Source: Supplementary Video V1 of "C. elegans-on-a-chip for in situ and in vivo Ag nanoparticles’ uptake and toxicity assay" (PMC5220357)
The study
The authors build a PDMS microfluidic chip in which a single C. elegans is incubated with or without silver nanoparticles and then drawn by suction into a wedge-shaped clamp channel, where body size, distance moved along the channel and fluorescence from a reporter gene are measured.

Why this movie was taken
It illustrates the chip's incubation chamber and a worm in it without chemical immobilisation. It is a single transmitted-light view with no fluorescent marker. The round outline is the incubation chamber (1.5 mm diameter, 50 µm deep by design), with a channel on each side. In the method, one L4-stage worm is injected through the inlet reservoir; the clamp channel next to the chamber tapers from 100 to 20 µm. The paper does not say which side is the inlet, nor the strain (probably wild-type N2) or whether nanoparticles were present in this movie. There is no printed clock or scale bar, and the frame interval is not given.

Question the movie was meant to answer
What does an untreated-by-anaesthetic worm do in the chamber, and how do its position and body shape vary over time?

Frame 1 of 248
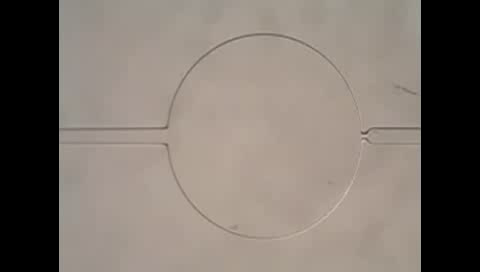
The system is a single C. elegans, probably wild type and, by the protocol, at the L4 stage, which will have to move in a shallow pool of liquid. The worm has no limbs: 95 body-wall muscle cells lie in four longitudinal bands beneath an elastic cuticle, and internal pressure keeps the body stiff. In this species, cholinergic motor neurons excite muscle on one side while GABAergic neurons relax the opposite side. The resulting dorsoventral bends travel along the body and push it forward or backward, and stretch feedback and touch neurons adjust them to the surroundings. In a 50 µm deep chamber, a worm a few tens of micrometres thick should bend mainly in the plane of view. With no anaesthetic blocking nerve or muscle, position and body shape will report this motor activity directly.

For now the chamber holds no worm. An L4, roughly 0.6 mm long, would span over a third of the 1.5 mm chamber, and its granule-filled intestine would show as a dark band; the few specks inside are far too short. Neither visible stretch of channel holds one either, including the narrow neck at one side, so this frame is a pre-loading baseline with no behaviour to read yet.

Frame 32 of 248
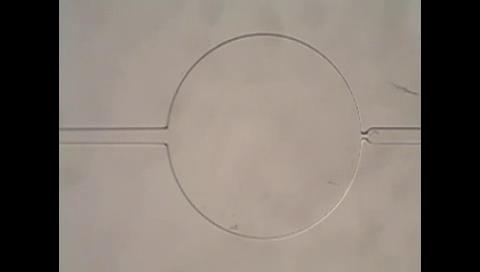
No worm has entered yet, so the system still shows no behaviour. Through frame 32 the chamber and both visible stretches of channel stay free of any body long enough to be an L4, and nothing inside bends or travels. The few specks hold their places, which fits debris stuck to the chamber surfaces; a worm in liquid, with its motor neurons and muscle unblocked, would normally change posture many times a minute. The small curved mark just beyond the narrow neck also stays put and is far too short to be an L4, so it is probably debris or part of the channel.

If a worm has been loaded, it is still outside this view, probably in the inlet reservoir or tubing. The stationary specks cannot tell us whether liquid is flowing, because stuck debris would not follow it. When a worm does arrive, its first displacement could therefore be passive carriage by the injection flow, and only body bends would show its own muscle activity.

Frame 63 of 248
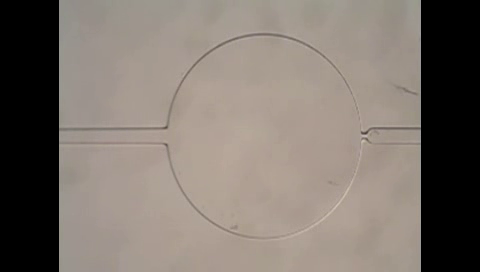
The worm is still absent, so frames 32 to 63 add no nerve or muscle activity to read. The chamber, the neck and both visible stretches of channel stay free of an L4-sized body, and the specks keep their places and outlines, which supports the earlier reading that they are debris.

A resting worm is an unlikely alternative. C. elegans can become quiescent, for example in the lethargus before each moult, but a motionless L4 would still show as a long body with a dark intestine. The emptiness therefore says nothing about the animal's vigour or any effect of silver. When the worm enters probably depends on the operator's injection and the flow, so the wait should not be read as a behavioural delay.

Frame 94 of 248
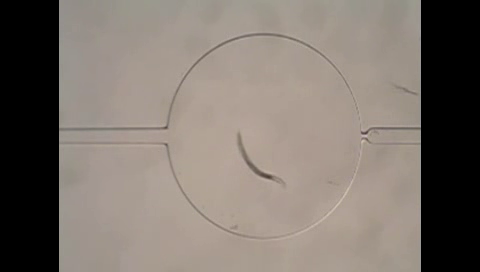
The worm is now in the chamber and swimming, so its neuromuscular system is working without anaesthetic, but it was delivered by flow. No body is visible through frame 74. At 76–77 the worm is a straight, motion-smeared streak that has shot down the open channel to the chamber mouth; by 79 it has slowed sharply inside and begun to curl, as expected where injected liquid spreads from a narrow channel into a wide pool. This makes the open channel the loading side.

Its own motor activity then shows. At 84 the whole body is a C; at 89 the front part bends the opposite way while the rear tip keeps the old curve; by 94 most of the body has reversed and the leading tip is bending back again. Bends start at the leading end and pass rearward, as dorsal and ventral muscles probably alternate; carriage would not readily explain that. From 84 to 94, however, the body as a whole moves about 0.27 mm almost straight toward the narrow neck, although its long axis is tilted about 45° to that line, so residual flow probably supplies much of the advance.

The worm is about 0.58 mm long, as expected for an L4. Its pale leading fifth, about 0.12 mm, meets the darkest part of the intestine abruptly, which fits a head with a clear pharynx. A worm clamped in the study's companion movie shows the same order: clear pharynx with round bulb, then the darkest gut.

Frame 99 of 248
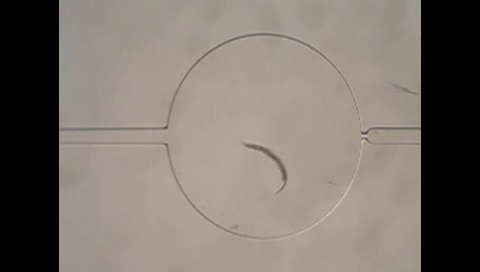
The worm completes another half swimming stroke, as muscle on the opposite side takes over along most of the body. At frame 94 only the pale leading tip had begun the new bend. By 95 the trunk is almost straight while the tip hooks more sharply; at 98 the bend reaches mid-body, and by 99 nearly the whole worm is a C facing the other way, its rear end the last and least curved. This supports the front-to-rear wave. Cholinergic drive has probably shifted to the newly shortening side, with GABAergic relaxation and stretch feedback helping the bend spread. The still pose at 95–97 is repeated video, so it should not be read as a pause.

The body as a whole moves about 0.1 mm straight toward the narrow neck, although its long axis points roughly 50° away from that line. A worm pushed only by its own wave should advance along its axis, so residual injection flow probably still carries it. The pale leading end, about a fifth of the body length, suits a head with pharynx; its fine taper alone does not argue for a tail, because clear tissue shows little contrast.

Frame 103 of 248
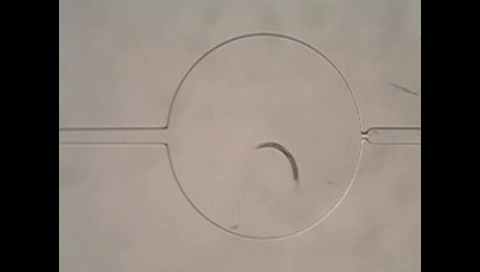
The worm reaches the peak of this C-bend and starts the next half-stroke from its pale end, so its motor circuit keeps alternating sides. At frame 100 the bend has reached the rear end, closing the C that was still incomplete at 99. By 102 the pale tip is swinging outward in a blur, and by 103 the front trunk has nearly straightened while the rear half holds the deepest curve. Muscle on the inner side is probably relaxing at the front under GABAergic inhibition while it is still shortened farther back, which is the phase lag that turns bending into thrust. The matching poses at 100 and 101 are another repeated frame.

The body as a whole again shifts roughly 0.1 mm toward the narrow neck, obliquely to its own axis. Between the two matching C-bends at 84 and 100, one cycle of bending, it has advanced about 0.42 mm, or 0.7 body length. Free swimming is far less efficient in other work: worms in bulk liquid beat at about 1.5 Hz but travel about 0.12 mm/s, under 0.1 mm per cycle (PMC2430527). Residual flow is therefore probably the main carrier here, with the rearward wave adding to it.

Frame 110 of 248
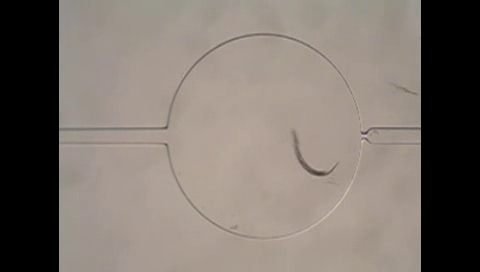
The worm completes another half-stroke, carrying the new bend from its leading end through almost the whole body. At frame 104 it is briefly an S: the rear keeps the old curve, the trunk is straight and the pale tip curls the opposite way. By 107–108 that curl has deepened and spread into the front trunk while the rear unbends, and by 110 the body is a C facing the other way, with its rear end nearly straight. Dorsal and ventral muscle have probably swapped roles segment by segment, keeping a phase lag. Bends to the two sides are about equally deep so far, roughly 100–145°, so they do not steer it strongly.

The body advances about 0.2 mm toward the narrow-neck side, still about 40° off its long axis. A nearby speck stays put, but stuck debris cannot exclude flow, and the oblique path suggests that flow carries much of this travel.

The leading end looks finely tapered at 110, but it is a clear segment about a fifth of the body long with the darkest intestine directly behind it. That order suits a pharynx better than a tail, so the head is probably leading and B-type motor neurons, used in forward movement, are probably driving the wave.

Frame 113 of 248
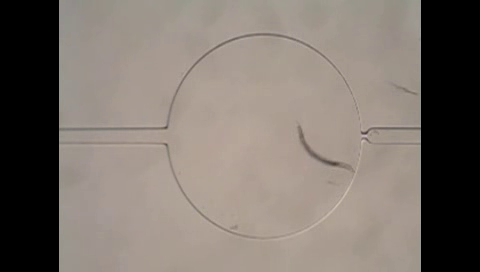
The worm begins the next half-stroke from its leading end, and the swing brings that end to the chamber wall for the first time. At frame 110 the leading tip was still hooked inward. By 111 it is opening in a blur, and by 112 the front half has nearly straightened and the pale tip curves the opposite way, while the rear half keeps a shallower version of the old C. Muscle on the formerly stretched side is probably now shortening at the front, ahead of the trunk. Frame 113 matches 112, another repeated frame, so it does not show the worm resting at the wall.

The leading tip gains just over 0.1 mm, partly by uncurling. It now looks broad and pale, though blur may widen it, and the trailing end is a fine point, which again suits head-first swimming. If so, contact could excite nose-touch neurons such as ASH and FLP, which trigger reversals in other work; no reversal is visible yet.

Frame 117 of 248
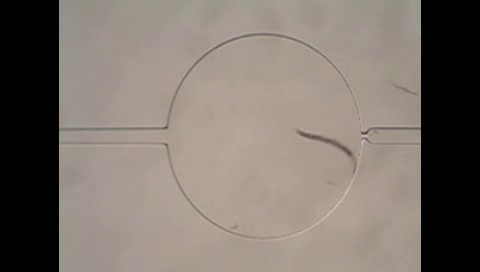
The worm keeps its swimming stroke going at the wall, but the wall now blocks its advance. At frame 113 only the pale leading end had begun the new bend. By 115 the trunk is almost straight while that end hooks along the wall, and by 116 the bend has spread through the front trunk, leaving a weak remnant of the old curve at the rear. Muscle on the new inner side is probably shortening progressively rearward. The wall may help fold the tip passively, but contact alone would not readily explain a bend that spreads into the free trunk, as in earlier strokes.

The leading tip gains almost nothing, while mid-body swings sideways by roughly 0.17 mm and the body as a whole still moves about 0.1 mm, toward the neck side. Residual flow toward the neck may help push the free trunk round the held tip. Frames 114 and 117 repeat their predecessors, so they show no pause. Despite contact, the wave still runs rearward, with no sign of a touch-evoked reversal. The clear leading portion, about a fifth of the body, again suits a pharynx better than a tail.

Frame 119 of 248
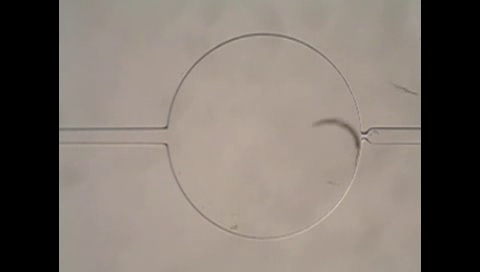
The worm completes its half-stroke against the wall, carrying the bend begun at its leading end through the trunk toward the rear. At frame 117 the rear half was nearly straight; by 118 the curve occupies mid-body, and by 119 the trunk is a deep C with the blurred rear end swinging inward last. Muscle on the inner side is probably shortening in sequence. With the front blocked, thrust or residual flow toward the neck may fold the trunk further; passive buckling may deepen the curve, but its orderly rearward spread resembles the earlier free strokes.

The pale leading end, hooked at 117, now lies almost straight along the wall. That could be the start of the next half-stroke or simply flattening by contact; later bending must decide. The trunk swings toward the neck by roughly 0.15–0.2 mm, but the tip stays beside the wall and does not enter the opening. The wave still runs rearward, so contact has not visibly triggered a reversal.

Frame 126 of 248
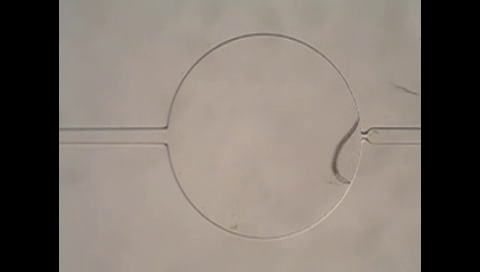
The worm starts another half-stroke while lying against the wall, and its body sweeps across the neck opening without entering it. At frame 119 the pale leading end was only straightening. At 122 the trunk, still a C, is pressed along the wall right over the opening, while the pale end stays on the far side of it. By 123 the pale end curves toward the wall and the rear keeps a remnant of the old C; by 124 the bend deepens behind that end, and by 126 it fills the front trunk and mid-body. This order favours the flattening at 119 as the start of this stroke, although contact may have helped. Muscle on the wall-facing side is probably now shortening progressively rearward.

The leading tip gains only about 0.1 mm along the wall, while the rear end swings about 0.34 mm to reach the wall on the other side of the neck. Flow leaving through the neck could draw the trunk onto the opening, in addition to the worm's own bending. The new bend then lifts the trunk off the opening, and there is still no visible touch-evoked reversal. The clear leading portion and finely pointed trailing end favour head-first swimming. Unchanged poses at 120, 121 and 125 are repeated frames.

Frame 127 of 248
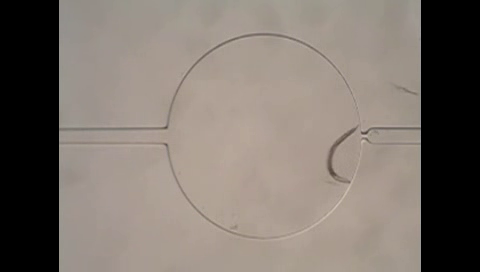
The worm carries the current half-stroke through the rear of its body, turning the shallow S of frame 126 into an almost complete C. The last remnant of the old curve, a slight opposite bend near the rear end, has straightened by 127, while the mid-body curve has deepened and extended rearward. Muscle on the wall-facing side is probably now shortening behind mid-body as the opposite side relaxes, continuing the same front-to-rear wave.

The leading tip gains almost nothing at the wall, so the bend mainly bows the trunk away from it by roughly 0.05 mm and draws the rear tip about as far toward the neck opening. With the front held up, thrust from behind could add some passive buckling, but that need not explain the loss of the rear counter-bend. The rear tip lies beside the opening without entering it. The blunter, clear front and finely pointed rear still favour head-first swimming, and no reversal is visible.

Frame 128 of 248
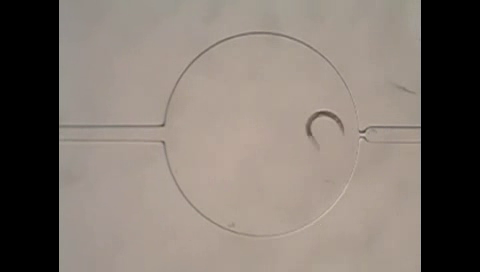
The worm is free of the wall and still bending strongly, so contact has neither trapped it nor silenced its motor circuit. At frame 128 its body is a deep C, more than a half circle, lying about 0.3 mm from its frame 127 position and clear of the wall and neck. The pale end is blurred and the rest of the body sharp, so that end is probably swinging quickly.

How it left the wall was not captured. This jump far exceeds the recent frame-to-frame advances, and the chamber and stuck specks also shift slightly together, so a recording gap is likely. A touch-evoked reversal, a turn and continued forward swimming all remain possible, and no speed can be calculated.

If the pale end is still the same end, the same side of the body is on the inside of the curve as at 127. That fits muscle shortening on that side, but after a gap it could be a later stroke. The pale end remains probably the head.

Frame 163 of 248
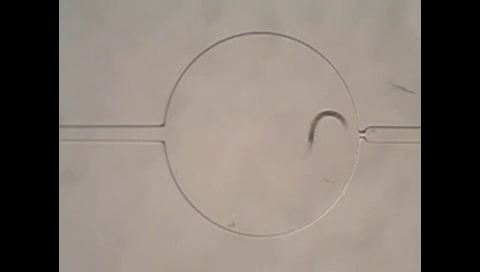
The worm starts another half-stroke from its pale end, the same pattern as before its contact with the wall. Between frames 128 and 162 its pose does not change. Because the pale end stays equally blurred and successive frames are almost identical, this is a held video image; a truly resting worm would look sharp, so it should not be read as quiescence or fatigue.

At 163 movement resumes from exactly that pose. The pale end has swung outward by roughly 0.1 mm and begins to curve the opposite way. The trunk just behind it has straightened, while mid-body keeps the old C. Muscle on the inner side is probably relaxing at the front as the opposite side begins to shorten. The other tip also opens outward and is now blurred, perhaps as a passive response to the front's swing or as late unbending.

The body as a whole shifts by hardly more than 0.01 mm, so this is reshaping rather than travel. The bend order still fits forward swimming with the pale end as the head, and no reversal is visible.

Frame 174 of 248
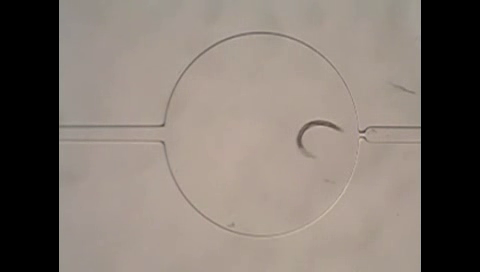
The worm completes about one full swimming cycle and now heads away from the neck, its motor circuit still alternating between sides. At frame 165 the bend begun at the pale end has straightened the trunk while the rear end keeps the old curve, and by 167 the body is a C facing the other way. At 170 the next reversal has straightened the front trunk with the old bend left only near the rear; by 172 it fills the front half, and at 174 the body is again a C like that at 163. Dorsal and ventral muscle have probably each taken one turn shortening, relayed rearward from the pale end.

The two sides are no longer matched: the C at 167–169 turns the body through only about 90°, whereas the one at 174 has reached about 180° and is still in progress. Before the recording gap the two sides bent about equally.

The body shifts roughly 0.08 mm toward the chamber centre, pale end first and along its own axis. Unlike the earlier oblique advance, this is what self-propulsion alone would give, so flow has probably died down. The heading has turned by at least 50° since the wall, so a turn happened during the gap, though a brief reversal before it remains possible. The finely tapered trailing end still favours a pale head.

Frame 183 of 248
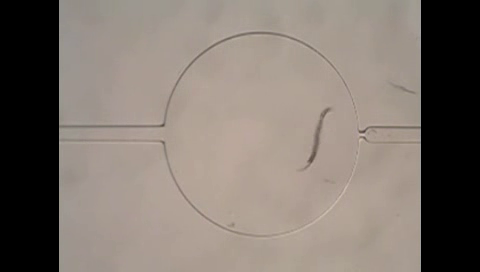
The worm tightens its C-bend almost into a ring, then unwinds into the next half-stroke on a new heading. Between frames 174 and 179 the total bend reaches about 250° and the two tips come within about 0.1 mm of each other, as muscle on the inner side probably shortens along nearly the whole body. The pale end swings outward at 180, and by 183 the trunk is almost straight: the pale tip hooks the opposite way while the far tip keeps the old curve. Inner muscle has probably relaxed from the pale end backward, with stored stretch in the cuticle perhaps helping it open.

The bend moves the body as a whole by only about 0.04 mm but steers it: compared with the similar straight-trunked pose at 170, the body axis at 183 has rotated roughly 30° toward the inside of the deep curve. Known omega turns use similarly deep bends for much larger reorientations, close to 180° in the escape response (PMC5030097). This looks more like an exaggerated half-stroke that leaves the worm partly turned, because the wave still runs rearward from the pale end and no reversal precedes it. The outline does not show whether the deep side is ventral, as in omega turns.

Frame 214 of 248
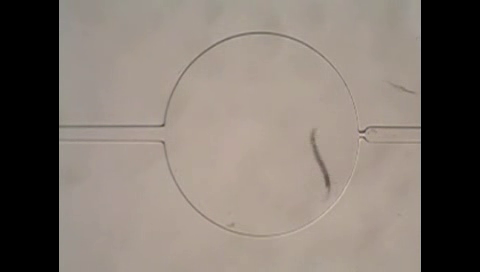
The worm keeps a regular swimming rhythm, its dorsal and ventral muscles alternating through about two full cycles. From the S of frame 183, the pale end's bend reaches the far half by 188, an opposite curve fills the pale half at 193, and the S returns at 199. The sequence repeats through the deep C at 209 and back to an S at 214. Each bend still appears first near the pale end, probably because motor circuits there lead and stretch feedback recruits muscle behind. One cycle takes roughly 15 frames, compared with about 18 before the recording gap; without a frame interval neither gives a beat rate.

The bends stay lopsided: one side reaches about 165–200°, the other only about 65–95°. Over these two cycles the body axis rotates another 35° or so toward the deeper side, so it now runs beside the wall rather than toward the chamber centre as at 174. Unequal dorsal and ventral drive would steer a worm this way, but the outline cannot say which side is which.

The body advances about 0.2 mm, pale end first and roughly along its axis. At about 0.1 mm, or a sixth of a body length, per cycle, this is the slip expected of free swimming and needs no flow. Sustained travel with the pale end leading favours forward swimming, since wild-type reversals are usually brief in other work. There is no sign of fatigue or paralysis.

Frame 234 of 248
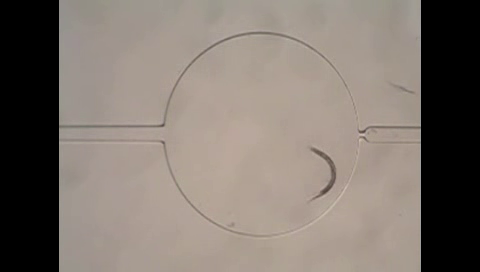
The worm keeps alternating dorsal and ventral bends through a second contact with the wall, so contact again neither stops its rhythm nor visibly reverses its wave. The S of frame 214 becomes a C by 217. At 220–221 the pale end has swung across to reach the wall, leaving the old curve only near the far tip, and by 224 the whole body is an opposite C. At 227 the pale end is already unbending while the far part curls more tightly, showing the phase lag; by 231–234 the first C has returned. The cycle still takes about 15 frames, so motor timing is probably little affected by the wall.

Between the matching C-bends at 217 and 234 the body advances only about 0.06 mm, roughly half the previous cycle's gain, perhaps because the wall deflects its thrust. The two sides are also less unequal, about 95–120° against 150–175°, and the heading holds almost steady alongside the wall.

The absence of reversal probably means that this glancing touch by the head was too weak, or that swimming overrides it; the movie cannot tell these apart.

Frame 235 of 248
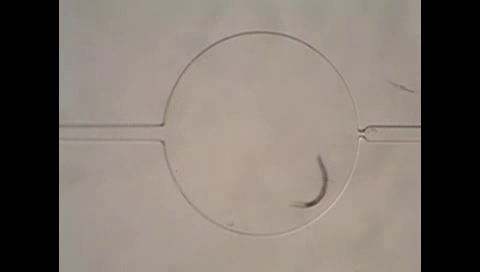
The worm remains strongly bent and active, but its curve now sits differently: the half nearest the pale end is tightly bent, while the far half has nearly straightened. At frame 234 the curve was spread more evenly along the body. If the usual wave continued, the pale end should unbend first and leave the curve in the far half, so this pose does not fit the next step of that stroke. It fits better an early bend filling the pale half in a later cycle. A brief reversal of the wave is possible, but a single pose cannot show it.

The chamber and stuck debris shift slightly together, as at 128, so a recording gap is likely. The body lies roughly 0.13 mm away, mainly in the pale end's direction. At the earlier gain of about 0.1 mm or less per cycle, that suggests at least one cycle went unrecorded, though it gives no speed. The pale end looks doubled, probably from rapid swinging, and its abrupt junction with the dark intestine again suits a head with pharynx.

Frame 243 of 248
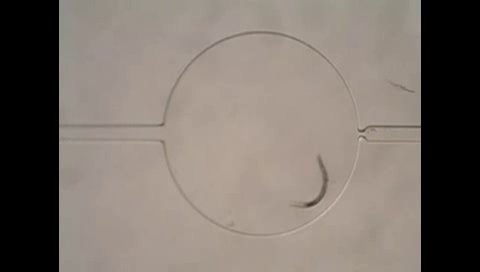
The worm shows no new movement: from frame 235 to 243 it keeps the same pose, with the pale half tightly bent, the far half nearly straight and both tips in place. At its earlier rhythm of about 15 frames per cycle, eight frames should have carried it through roughly half a cycle, to an opposite bend.

The pale end stays doubled throughout, as a tip caught mid-swing would look, whereas a resting worm's tip should have sharpened. This is therefore probably one held image, as at 128–162, and not quiescence, fatigue or silver-induced paralysis. A true pause, with dorsal and ventral muscle holding a fixed bend, is less likely but cannot be fully excluded.

The interval thus adds no stroke to count and no test of whether the wave briefly reversed before 235. The evidence for an intact motor rhythm still rests on the earlier strokes.

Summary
A single worm, with no anaesthetic blocking nerve or muscle, swims by alternating bends. Dorsal and ventral muscle probably shorten in turn, under cholinergic excitation and GABAergic relaxation, with stretch feedback helping each bend spread. No worm is visible through frame 74. At 75–79 it is flushed in fast and straight through the open channel, then slows and curls inside. From 84 to 112 bends start at its pale leading end, probably the head, and pass rearward, while the body moves about 0.7 mm toward the narrow neck, probably carried largely by residual flow. From 113 to 127 it keeps bending against the wall; its trunk sweeps across the neck opening (122) without entering. A probable recording gap precedes 128, where it is already free of the wall. It then swims toward the chamber centre (163–174), curls almost into a ring (174–179) and reopens on a new heading. From 183 to 234 it alternates with a cycle of roughly 15 frames, curving round until it runs beside the wall, with a second wall contact from 220. Frames 128–162 and 235 onward are probably held images, not rest.

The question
The movie answers partly. An unanaesthetised worm swims actively: its 0.58 mm body passes repeatedly through C, S and opposite C shapes (84–127, 163–234), travels through the chamber, meets the wall twice and changes heading. Frames 99, 110 and 119 show successive opposite bends; 126 shows an S against the wall. Position has two regimes. Before the wall it advances about 0.4 mm per cycle along the line from inlet to neck, about 45° off its own axis, which points to flow. After the gap it moves about 0.1 mm per cycle, roughly along its axis, as free swimming should. Shape varies from nearly straight to a bend of about 250°. The cycle is about 18 frames before the gap and 15 later, but without a frame interval, and with held frames and gaps, beat rate, speed and true pauses cannot be measured. One worm of unknown exposure cannot reveal silver's effects.

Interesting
First, wall contact neither stops the bends nor visibly reverses the wave (113–127, 220–234). The touch input may be weak, or swimming may override it. I am fairly sure for the captured frames, but the exit from the wall is missing. Continuous high-speed filming of wild type and touch-defective mec-4 or osm-9 mutants would test this.

Second, every captured bend appears first at the pale end, which also leads the later, axis-aligned travel. That end is a clear fifth of the body with the darkest gut directly behind it, as in the study's clamped worm, whose pharynx is visible. Head-first swimming is therefore very likely, though this movie does not resolve the pharynx itself. Higher magnification or a pharyngeal myo-2::GFP marker would settle it, and calcium imaging of A- and B-type motor neurons would show which circuit drives the wave.

Third, bending becomes lopsided after the gap. One side bends about 150–250° and the other about 65–120°, and the worm turns about 65° toward the deeper side between 163 and 214, roughly 30° of it during the near-ring at 174–179. Before the gap both sides bent about equally and the heading held until the wall. The bias could be a steering response after contact or a spontaneous turn; I am sure of the asymmetry but unsure of its cause. Long recordings without flow, at a magnification that shows the vulva and so the ventral side, could separate these.

